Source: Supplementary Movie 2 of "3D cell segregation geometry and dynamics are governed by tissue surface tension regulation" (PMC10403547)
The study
The authors use several vertebrate cell types in culture, including fish keratinocytes, human tumour cell lines and zebrafish germ layer progenitors, to test how cell contacts and actomyosin contractility relate to how cells aggregate and sort from one another.

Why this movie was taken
It is part of the basic description of contacts between cells of the same type, using the dual pipette aspiration assay. Two untreated cells of the EPC fish keratinocyte line (printed label "EPC-EPC") are handled with two glass micropipettes, one for holding and one for probing, about 3.5 µm in internal radius at the tip. In the assay, cells are allowed 1 min of contact, then the pipettes are pulled apart at 20 µm/s, with the probing suction raised in steps between pulls. Single-panel brightfield view, no fluorescent marker, 40x objective. It is described as real time, but no clock or scale bar is seen in the first and last frames and the frame interval is not stated.

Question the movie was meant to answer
How do two EPC cells behave when brought into contact and pulled on, and what do their shapes and their contact look like?

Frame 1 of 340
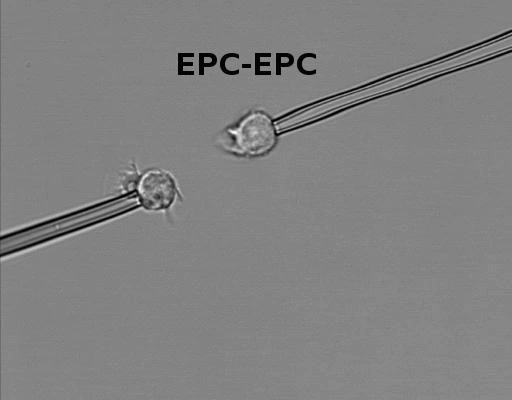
Two EPC fish keratinocytes are held in suspension, one on each micropipette, not yet touching and with no substrate to spread on. Each cell body is close to a sphere, as expected when a contractile actomyosin cortex under the membrane pulls the surface tight and nothing opposes it. The cells are not passive drops, though. One carries thin spikes and a small ruffled lobe beside its pipette, and the other has a broad, folded protrusion on the side facing its partner. These are probably actin-based filopodia and lamellipodium-like sheets, though some spikes could be retraction fibres left from detachment; brightfield cannot tell which.

In other epithelial cells, touching membranes bind through cadherins, which connect via catenins to the actin cortex. The contact then grows as cortical tension at the interface falls relative to the free surface, and its strength depends on both bonds and their cytoskeletal anchorage. The assay will press the cells together briefly, then pull them apart with rising suction, so the force needed to separate them reports adhesion strength, while their shapes show how the cortex yields. For now the gap is wide and both cells are grasped over only a small patch, giving the unadhered starting state.

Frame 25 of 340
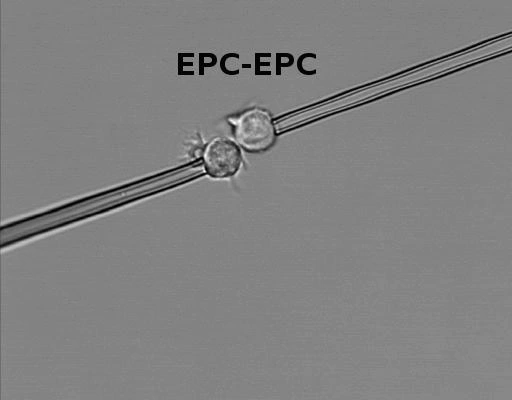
The two EPC cells are now touching, but they were brought together by the pipette, not by their own movement: the spiky cell is carried quickly across the gap, and the pair then stays apposed with only small adjustments. Both bodies remain nearly round and meet over a short patch with a deep notch on either side. Cortical tension therefore still dominates their shape, and the interface has not visibly spread.

The first cadherin bonds may be forming at this patch, but apposition alone does not show adhesion; only resistance to pulling will. The spiky cell's protrusions keep much the same arrangement during transport, so they behave as structures attached to its surface. The partner's pointed fold has tilted away from the contact and its broad sheet is harder to make out, probably because the cell was pushed and turned slightly, though active retraction or a focus change is possible.

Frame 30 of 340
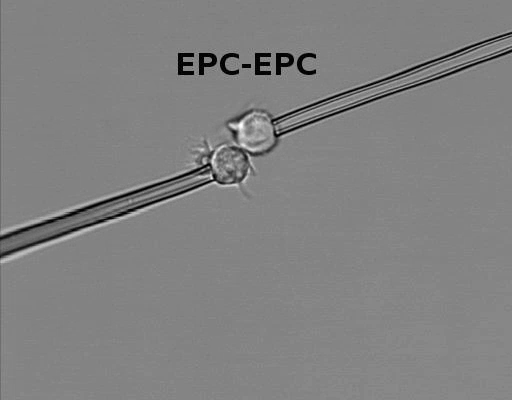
The two EPC cells are pressed a little closer and then slid along each other, so the patch they share is moved across their surfaces rather than growing. The spiky cell is first pushed into its partner, which brings the centres about 8% nearer and moves the partner only slightly. It is then carried in small steps around the partner's edge, about a quarter of a cell diameter in all, while half of the lost distance is regained. This is repositioning and not yet a separation test.

The quick recovery of spacing shows that the cortex, or the suction grip, yields elastically to a small push and that the pressing did not spread the contact. Neither cell visibly turns: the partner's pointed fold and the spiky cell's protrusions keep their orientations. The membranes therefore probably slid past each other, which fits a young contact with few bonds, or bonds that break and re-form, not yet anchored firmly enough in the cortex to roll the partner. Suction also holds both cells against turning, so this does not measure adhesion strength. The bodies remain round, with a deep notch at the contact, so cortical tension still sets their shape.

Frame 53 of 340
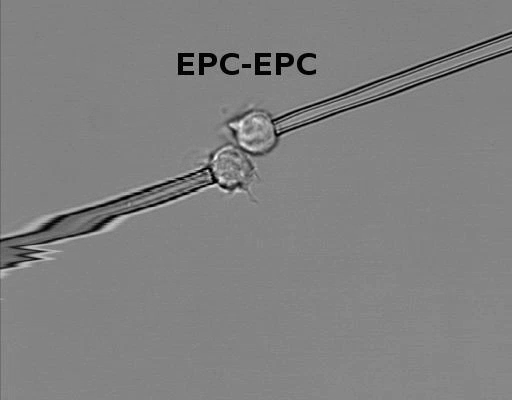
The EPC pair stays together while the spiky cell is probably let go by its pipette. Midway through, the surface texture of the spiky cell changes abruptly from one frame to the next, and the probing pipette's mouth changes from merging with the cell margin to a closed outline lying against it. The partner and the holding pipette keep their texture and sharpness at that moment, so a refocus of the microscope does not explain it. Suction was probably released or lowered, and the spiky cell shifted or rolled slightly in depth as its gripped membrane came free.

The tuft beside the pipette fades at the same step while short spikes on the far side become clearer, so tilt of this one cell explains the change better than retraction of its protrusions. The partner's pointed fold persists.

The contact does not visibly spread: both bodies stay close to round, the notches remain deep, and the centres ease slightly apart as the earlier press relaxes. Cadherin bonds could be accumulating and linking to actin, but brightfield cannot show that. The pipette still rests against the spiky cell, so the contact has not been loaded. Its bent and jagged shaft in the last frame means it is starting to move sideways.

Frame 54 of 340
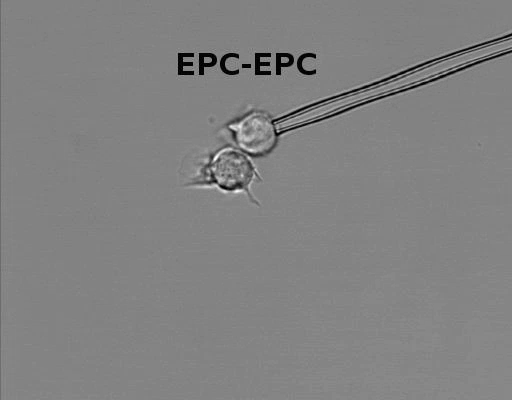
The EPC pair is left to itself: the probing pipette has gone, and the spiky cell remains beside its partner, which the holding pipette still grips. The pipette leaves within one frame, travelling at least about five cell diameters sideways and not along the line joining the cells, while the spiky cell shifts by only a few hundredths of its diameter. Neither cell is drawn out and the notches stay deep. As the mouth already looked detached from the cell margin, this is most likely the planned release that leaves the pair in undisturbed contact, not a failed pull. The paper's goldfish keratinocyte movie shows the same hand-off before its contact period.

The step therefore says little about adhesion strength, only that the spiky cell was not carried off with the glass. Being left behind without suction needs few bonds, or none.

The tuft beside the former grip is visible again, now with a thin sheet and a long, straight spike where the pipette had been, so these structures had been covered or tilted out of view and not retracted. Suction may have drawn out some of that membrane.

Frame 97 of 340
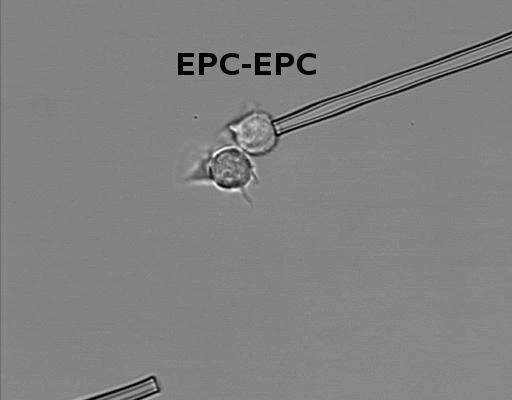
The spiky EPC cell is now held only by its bond to its partner. With the probing pipette parked well clear, it barely shifts, while loose particles nearby drift steadily through the medium. This is better evidence of adhesion than the earlier apposition, because unbonded cells should also have drifted, although the load here is weak.

The spiky cell does slowly turn or tilt by a few degrees: its lower spikes swing the same way while its body stays put. A small, compliant contact would allow such pivoting, probably driven by gentle flow or settling. Its rear tuft narrows toward a triangular sheet, which could be tilt, focus or actin remodelling.

The centre-to-centre distance is unchanged, and the bodies stay round with deep notches. Without a pipette pressing them, the pair neither separates nor visibly compacts. Cortical tension at the interface has therefore probably not fallen far, although catenin-anchored bonds could still be strengthening unseen.

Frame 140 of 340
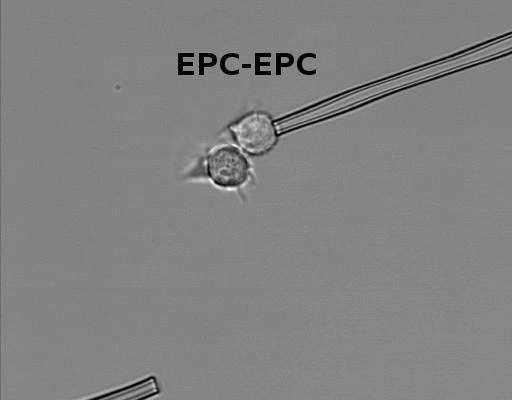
The spiky EPC cell now swings slightly around its partner without separating, as a cell tethered by a small, compliant contact should under gentle drag. Its body creeps a few degrees around the held cell, in roughly the direction loose debris is drifting, while the debris travels well over a cell diameter. The centre-to-centre distance stays nearly the same, so the bonds hold against being carried off but give a little sideways.

The spiky cell's lower spike tilts by about the same angle, whereas the partner's pointed fold stays put. The same face of the spiky cell therefore probably remains against the partner, with the patch shearing the partner's membrane and cortex or re-forming bonds a little further along. The shift is too small to decide between these.

Both bodies stay round with deep notches, so prolonged contact still brings no visible compaction. The lower spikes look softer, but tilt or focus could explain this as well as retraction.

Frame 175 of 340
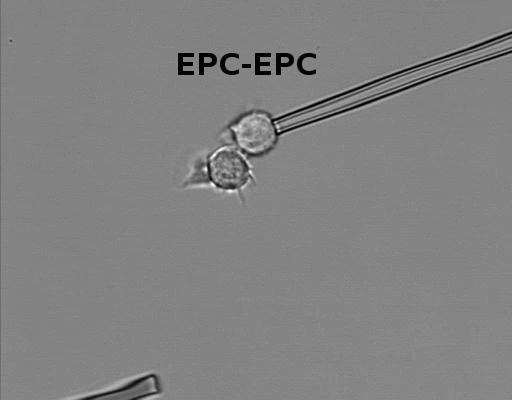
The EPC pair holds through continued waiting, and the spiky cell rocks slightly on its contact without parting. Its body settles back by a few degrees around the held partner, this time roughly against the direction in which loose debris is drifting. Drag along that drift therefore cannot be the whole explanation for its earlier swing; gravity, local flow or slow give in the contact may also contribute.

The projected distance between the two centres grows by about 6% during this settling. A contact that was compacting would do the opposite. Either the bonded patch gives a little, or the pair tilts so that less of the overlap lies along the line of sight; brightfield cannot separate these. The bodies stay round with deep notches, so cortical tension still limits spreading even if bonds are strengthening unseen.

The spiky cell's rear tuft tilts and shows a fainter sheet beside it, while its internal loop and granules fade. The partner's texture and holding pipette change in the same late period, so a focus shift probably explains most of this, without needing protrusive growth. The parked probing pipette keeps its place; its warped outline in the last frame is the focus beginning to change during readout.

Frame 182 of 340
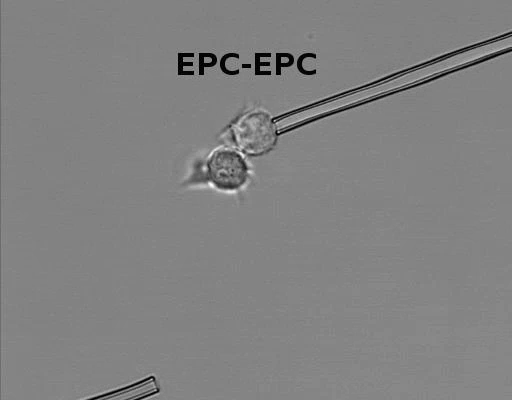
The EPC pair is mechanically quiet: neither cell moves or changes shape appreciably, and the weakly loaded contact holds. What changes is the focal plane, which moves to one side of its starting level, comes back, and settles beyond it on the other side. Both cells and both pipettes change appearance together.

The sweep shows the spiky cell's surface in depth. At one extreme its rim is wrinkled and carries short projections around much of the free margin; nearer the starting level its longer lower spikes and rear sheet are clearer. They therefore probably surround the body, consistent with actin-based protrusions, membrane folds or retraction fibres, and their coming and going is not growth or retraction. When the spiky cell is sharp, the held partner is strongly blurred, so the two lie at different levels and the pair is tilted in depth. Sagging under gravity on a compliant contact could explain that, though the direction is unknown, and the true contact may be partly hidden in projection.

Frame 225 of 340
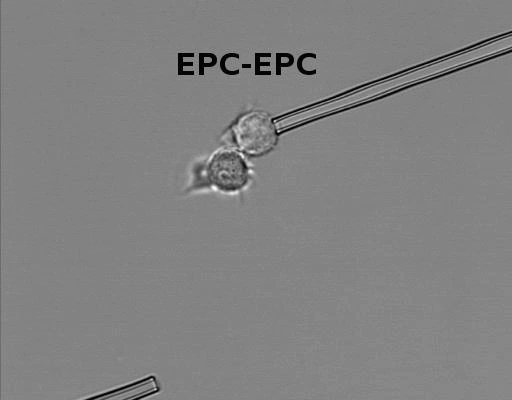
The EPC pair stays in a mechanical steady state. With the probing pipette still parked, the spiky cell remains attached to its held partner, and neither the centre-to-centre distance nor the round cell outlines change appreciably. The spiky cell's rear sheet dips slightly and its lower spike tilts the same way, so the body has perhaps pivoted by a few degrees. That is close to the limit of detection and the focus drifts slightly, so it is not evidence of active movement.

The lasting notches weigh further against slow compaction: if adhesion were steadily lowering interfacial tension, the cells should flatten together and the notches should open out, and neither is seen in this projection. Cortical tension and adhesion therefore probably stay near balance with only a small contact. Bonds could still be recruiting actin and strengthening without widening it, which only a separating pull can test.

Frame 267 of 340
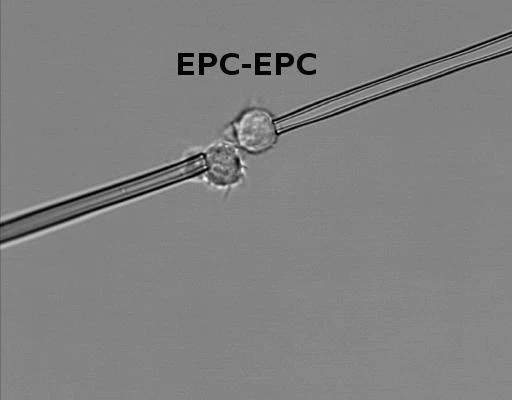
The EPC pair is being gripped again for a separation test, and its contact holds while the spiky cell is first rocked and then rolled. As the parked probing pipette starts back, the spiky cell bobs by up to about an eighth of its diameter and settles within a few frames, while the partner moves much less. Disturbed medium or vibration probably caused this, and the recovery shows the contact acting as a flexible hinge.

The pipette reaches the rear sheet, meets the body, and its mouth then moves about half a cell diameter sideways. The body follows by about half as much, and the rear sheet and lower spikes swing the same way, so the cell turns as a unit. Part of the rear sheet lies across the mouth and may be caught by suction, though no aspirated tongue is clear.

The body orbits its partner by about 10 degrees while the partner shifts slightly without clearly rotating. The contact therefore probably sheared or rolled, with bonds stretching or breaking and re-forming. Small, compliant adhesions allow this without separation. The centres end only a few percent further apart and the notches remain deep, so the renewed grip has neither greatly stretched nor compacted the pair.

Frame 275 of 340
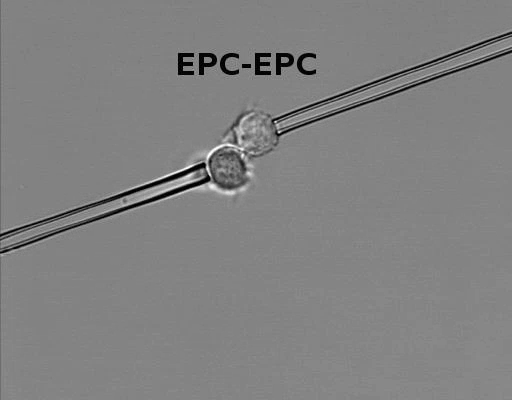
The operator is adjusting the probing grip in depth, and the spiky EPC cell moves with it while staying bonded to its partner. The probing pipette shifts sideways by about a quarter of a cell diameter and its focus changes along its length, while the holding pipette stays comparatively sharp. Pipette and cell therefore probably moved in depth together, so the cell's new bright rim and blurred spikes do not show that protrusions were lost.

The cell body follows only partly and the partner barely shifts. The contact therefore probably tilted or sheared, with membranes and anchored bonds giving slightly. The cells' edges now seem to overlap more, but that is expected from a depth offset and is not evidence of compaction.

A speck inside the pipette does not travel along it. The mouth may thus be sealed by the cell or the suction low, unless the speck is stuck to the glass. No drawn-in tongue is clear, both bodies remain round, and no separating pull has begun.

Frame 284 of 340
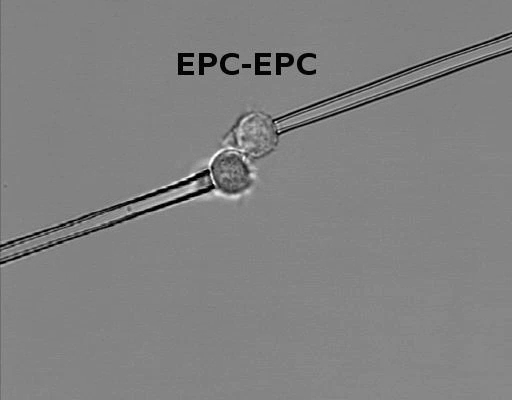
The probing pipette is still a weak grip on the spiky EPC cell, while the cell's bonds to its partner hold. The pipette first goes further out of focus and back, probably an adjustment in depth, and the spiky cell shifts with it by about a tenth of its diameter. In the last step the mouth moves sideways by about a sixth of a cell diameter, but the spiky cell follows by only about a quarter of that distance. The glass therefore slides across the cell's rear instead of carrying it, so suction is probably low.

The held partner moves by no more than about 3% of its diameter, close to the limit of detection, so there is no clear evidence that force is passed on into its cortex. The spiky cell's contact with its partner resists this light drag better than its contact with the glass does.

Centre-to-centre distance is nearly unchanged, neither body stretches, and the notches stay deep, so this is not yet a separating pull. A bright margin of the cell lies outside the mouth, so the dark texture inside it is more likely the rear sheet seen through or drawn into the glass than a tongue of the body. The speck in the pipette moves with the glass and not along it, so there is still no sign of flow.

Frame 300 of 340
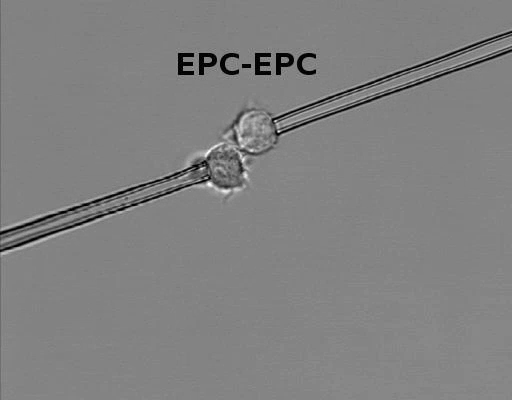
The probing pipette loses its hold on the rear of the spiky EPC cell, takes it again, and grips it firmly, while the contact with the partner survives. At first the mouth slips sideways past the cell, which hardly moves, and the rear sheet springs back into view beside the glass. The pipette then presses on again in a strongly blurred plane. When focus returns, dark material fills the mouth and the cell has become narrower and angular, with a flat free flank and a drawn-out corner. Suction has probably been raised, deforming the cortex and drawing in rear membrane.

The new grip shows in the cell's motion. Late in the interval the pipette moves sideways by nearly a quarter of a cell diameter, and the spiky cell follows almost fully. The partner shifts only about a seventh as far, so most of the motion is taken up by shear or pivoting at the contact.

The spiky cell's projected overlap with its partner increases and then recedes, supporting tilt in depth and not compaction. Its lower spikes, internal loop and rear sheet come back with focus, so these had not been lost. Centre-to-centre distance ends slightly greater and the notches persist, so no separating pull has begun.

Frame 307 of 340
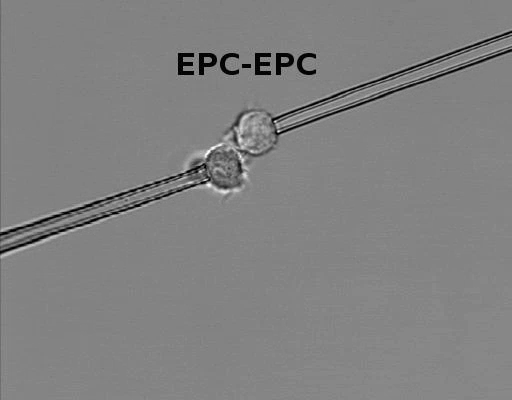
The spiky EPC cell is now moved almost as part of its pipette, and the contact with its partner behaves as a compliant tether. The pair is quiet at first; then the mouth dips by about a fifth of a cell diameter and returns a little over half way. The spiky cell follows by roughly two thirds as much and also returns. The partner moves the same way by about a third of the spiky cell's shift and partly settles back, so this time some of the load does cross the contact into the partner. The remainder is taken up by bonds and cortex flexing or shearing at the contact and by give in the grips.

The partner stays round. The spiky cell keeps the flat free flank and drawn-out corner it took on when it was gripped, so suction still deforms its cortex, and this small test adds no visible stretch. The notches persist and the centre-to-centre distance is essentially unchanged. That fits intact adhesion, but it is not a test of strength. The jagged pipette outline means it is moving during readout.

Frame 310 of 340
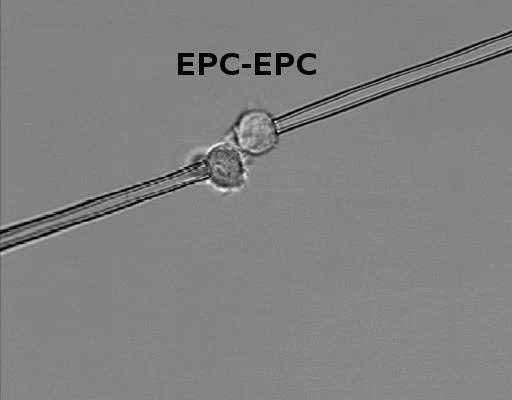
The bonded EPC pair takes a larger sideways swing, and the contact flexes and recovers without separating. The probing pipette swings by about 0.3 cell diameters toward the partner's side, pauses and returns most of the way. The spiky cell follows by about a quarter of its diameter and comes back, while the held partner hardly moves. Most of the motion is therefore probably absorbed by pivoting or shear at the contact. Motion this way presses and rolls the cells together instead of pulling them apart, so it does not test adhesion.

The two centres come about an eighth closer in projection, then move apart again. This is a passive swing, probably with some tilt or squeezing, and not compaction. The partner stays round and the notches persist. The spiky cell stays flattened along its free flank, as suction on its rear would keep it.

During the pause, a dark wedge is clear just inside the mouth. It is probably drawn-in rear membrane, though the rear sheet seen through the glass could look similar. The speck inside the pipette still moves with the glass, so no flow past the cell is evident.

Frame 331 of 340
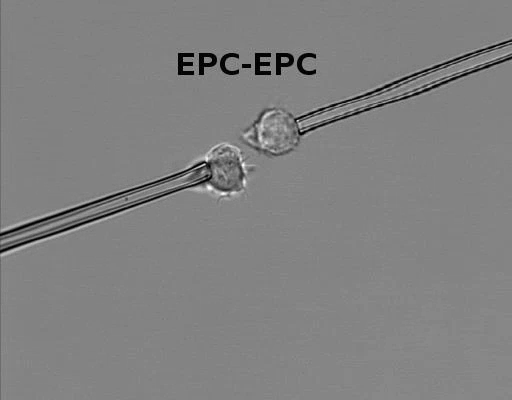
The bonds between the EPC cells give way in the first clear separating pull. The pair is nearly quiet until late; then the partner's pipette starts to withdraw, the partner shifts slightly while the spiky cell stays put, and in the next frame a gap of nearly half a cell diameter separates them. The spiky cell remains on its own pipette, where the dark wedge in the mouth supports drawn-in rear membrane and a strong grip. The pipette called holding so far does the pulling, so the two may have exchanged the holding and probing roles.

Neither body is drawn out before the break, and no membrane tether spans the gap, though a thin one could escape brightfield. The contact failed before the cortex visibly yielded. Bonds between cells or their cortical anchors could have failed; in zebrafish embryo cells, cadherins were found to uncouple from the cytoskeleton and not from each other (PMC8694416).

The partner stays round. The spiky cell's flat flank and angular corner were already present under suction, so rupture did not cause them. Spikes and fine threads beside the contact were also visible before the break, as was the partner's pointed fold, partly hidden behind its neighbour. Both are uncovered by separation and need not have been drawn out by it.

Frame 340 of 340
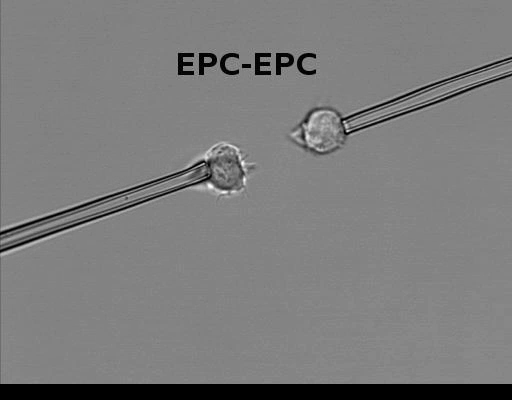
The separation of the EPC cells is complete. The partner is carried away at a steady rate of about two fifths of a cell diameter per frame, just over one further diameter in all, and then stops, while the spiky cell keeps its place on the other pipette. No strand spans the wider gap, the partner does not lag, and neither cell is dragged toward the other, so any unseen membrane tether bears little load. The brief waviness of the pipettes is vibration during readout.

The partner's pointed fold stays about as long as it was just after rupture, and the spikes on the spiky cell's flank persist. Both therefore look like existing protrusions and not elastic strands still recoiling. The spiky cell's flat flank and drawn-out corner do not relax after the load is gone. Since it is still held by suction, the grip is a more likely cause than an imprint of the contact, although slow cortical relaxation cannot be excluded. Otherwise both bodies stay compact and intact: adhesion failed at the interface or its cortical anchors before either cortex was visibly overcome. Brightfield cannot show which link broke.

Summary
The EPC pair behaves as two stiff bodies joined by a small, compliant bond. In each cell, cortical tension, presumably from actomyosin, keeps the body nearly round. Adhesion, probably by cadherins anchored to actin, resists separation; none of these molecules is visible here.

The cells start apart (frame 1), touch at about frame 13, and are pressed and slid along each other (frames 25 to 30). The spiky cell is probably released from suction at frames 44 to 45, and by frame 54 the probing pipette has been moved aside. Until it returns at about frame 258 the bond alone holds the cell while debris drifts past, with slight pivoting and no visible spreading of the contact. Once back, the pipette grips weakly, slips off the cell's rear (frames 284 to 286), and from about frame 294 grips firmly, leaving the spiky cell narrower and angular to the end. The contact then pivots or shears under sideways tests (frames 297 to 310). At frames 330 to 331 the partner's pipette withdraws and the contact breaks in one pull. The cells are intact and fully separated by frame 336. Times are frame numbers only, because the frame interval is unknown.

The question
Mostly answered for this pair. Two EPC cells stay together without the probing pipette (frames 54 to 258), their bond yields sideways, and the first clear pull breaks it within about two frames without drawing either cell out (frames 330 to 331). The first withdrawal is most likely a planned release for the contact period: the mouth had already let go, the pipette left sideways, and the paper's goldfish keratinocyte (PFK) movie has the same step. In that PFK movie the contact survives a pull that takes a cell out of its pipette, and breaks only after the cell is gripped again. That fits a stronger PFK contact, but suction and calibre may differ.

The shapes are round bodies, a narrow contact with deep notches and no compaction; the projected centre distance grows by about a tenth between frames 140 and 225, by tilt or by give in the contact. The spiky cell's later angular shape goes with suction. Contact width is uncertain because the cells overlap in depth. Suction is not displayed, so separation force cannot be calculated, and one pair cannot represent the line.

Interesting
1. The contact stays narrow throughout attachment. Adhesion may lower interfacial tension too little to overcome the cortex. A narrow contact need not mean weak bonds: in cadherin-expressing doublets, separation force far exceeded that expected from static adhesion energy (PMC8694416). I am fairly sure of the absence of visible spreading, but not of the cause. Measure contact angles in three dimensions, with and without blebbistatin or calcium removal, alongside separation force.

2. The contact shears or pivots while resisting separation (frames 30, 140, 244, 267, 300 and 309), and the partner follows by only a small part of the motion. Bonds may be mobile, turn over, or sit in a deformable cortex. I am moderately sure of the motion, but grip slip and tilt contribute. Track labelled cadherin and surface beads during controlled sideways displacement, comparing intact cells with alpha-catenin-depleted ones.

3. Spikes and fine threads lie beside the contact before rupture and remain on the spiky cell's flank afterwards (frames 297 to 340), as does the partner's pointed fold. They are therefore mostly existing protrusions, some of which may have bridged the notch. I am fairly sure that they predate the break, but unsure whether any carried load. Image membrane and actin markers in different colours in each cell through rupture, looking for actin cores and transferred membrane.

